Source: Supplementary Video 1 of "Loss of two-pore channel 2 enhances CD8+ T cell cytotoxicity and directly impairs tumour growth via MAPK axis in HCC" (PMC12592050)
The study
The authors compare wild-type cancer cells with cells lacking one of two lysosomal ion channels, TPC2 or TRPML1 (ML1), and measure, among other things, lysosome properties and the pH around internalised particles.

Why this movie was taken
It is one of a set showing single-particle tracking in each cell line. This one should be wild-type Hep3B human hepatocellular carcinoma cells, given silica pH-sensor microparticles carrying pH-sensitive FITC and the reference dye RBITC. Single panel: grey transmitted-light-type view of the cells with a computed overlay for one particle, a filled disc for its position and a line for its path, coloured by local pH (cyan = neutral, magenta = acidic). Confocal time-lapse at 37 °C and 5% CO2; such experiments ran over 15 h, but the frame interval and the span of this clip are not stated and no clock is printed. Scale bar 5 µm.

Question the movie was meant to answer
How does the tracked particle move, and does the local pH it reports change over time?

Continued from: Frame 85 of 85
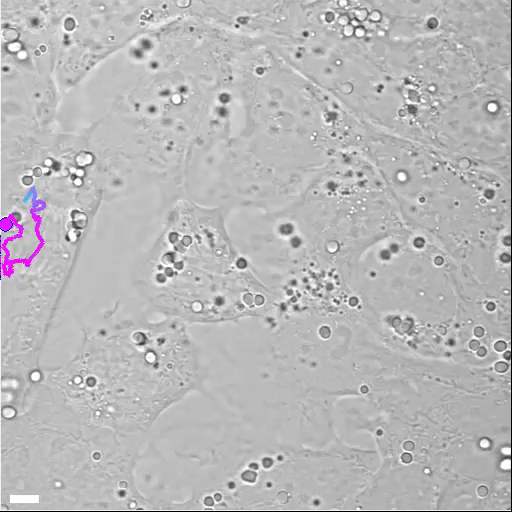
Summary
Cultured hepatocarcinoma cells, presumably wild-type Hep3B, enclose silica sensors in membrane compartments. V-ATPase pumps protons into these, probably helped by fusion with endosomes and lysosomes, while counter-ion flux limits the voltage that would stop pumping. Times are frame numbers, as no clock is shown.

The tracked compartment starts near neutral (frame 1), reaches the middle of the displayed scale by frame 7, creeps on slowly to about frame 24, then falls sharply to about 85% of the way to the acid end by frame 27. It approaches the end slowly (about 97% around frames 58–66) and eases back slightly after frame 67, to roughly 87–95%. Pumping apparently keeps up with leak.

The particle wanders near its starting area, travels with neighbouring beads and the nuclear edge (frames 27–39), stalls (42–52), makes a brief excursion (57), then loops back to about 5 µm from its start. Moving cells, crowding and probably motors share in this.

Meanwhile beads keep arriving, and smooth spaces widen between cells from about frame 57. One layer cell probably divides early (46–53). A bead-laden neighbour very probably completes mitosis: its nuclear outline is lost (64–68), a plate forms (72–78), two bands separate (79–80), the cell pinches (81–82) and two daughters respread (83–85).

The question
The movie answers this partly. The particle moves irregularly, with reversals, stalls and bursts, over a range of about 16 µm, but ends close to its start. Its reported pH clearly falls from near neutral almost to the acid end, in two fast phases (frames 1–7 and 24–27) joined by a slow one, and does not return toward neutral. The small easing after frame 67 could be slight proton loss, focus, or a tracking swap, since the particle parts from its companion beads in the same steps.

Most of the fall precedes the longest run (27–39), so that run is not required. Speeds, acidification time and final pH cannot be given without a frame interval and scale values. In breast cancer cells, similar silica sensors imaged every 30 s acidified in about 16–20 min on average [PMC9052195]. FITC bleaching could add to the fall, though its uneven timing argues against bleaching alone. Motor transport is not separated from cell movement.

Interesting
First, the bead-laden cell passes through plate, separated bands, furrow and respreading, and each daughter keeps beads (frames 72–85). Division would share out sensors and lower the load per cell. I am fairly confident of the division, less of the split, in which the upper daughter seems to hold more. Lysosomes can be inherited unequally in human neural stem cells [PMC8836802]. A chromatin label and membrane marker, with beads counted per daughter over many divisions, would test it.

Second, acidification slows midway (frames 7–24) before a rapid fall to frame 27. This could mark an endosome-like stage before lysosome fusion. I am fairly sure of the slowing and unsure of its cause. Imaging Rab5, Rab7 and LAMP1 alongside many beads, with bafilomycin as control, would test it.

Third, an earlier cell pinches into at least two, perhaps three, lobes that respread (46–53), beneath a bright body that hides part of the event. A multipolar division is possible in cancer cells, but I am unsure, since a neighbour could supply the third lobe. Labelled spindle poles and chromatin would settle it.

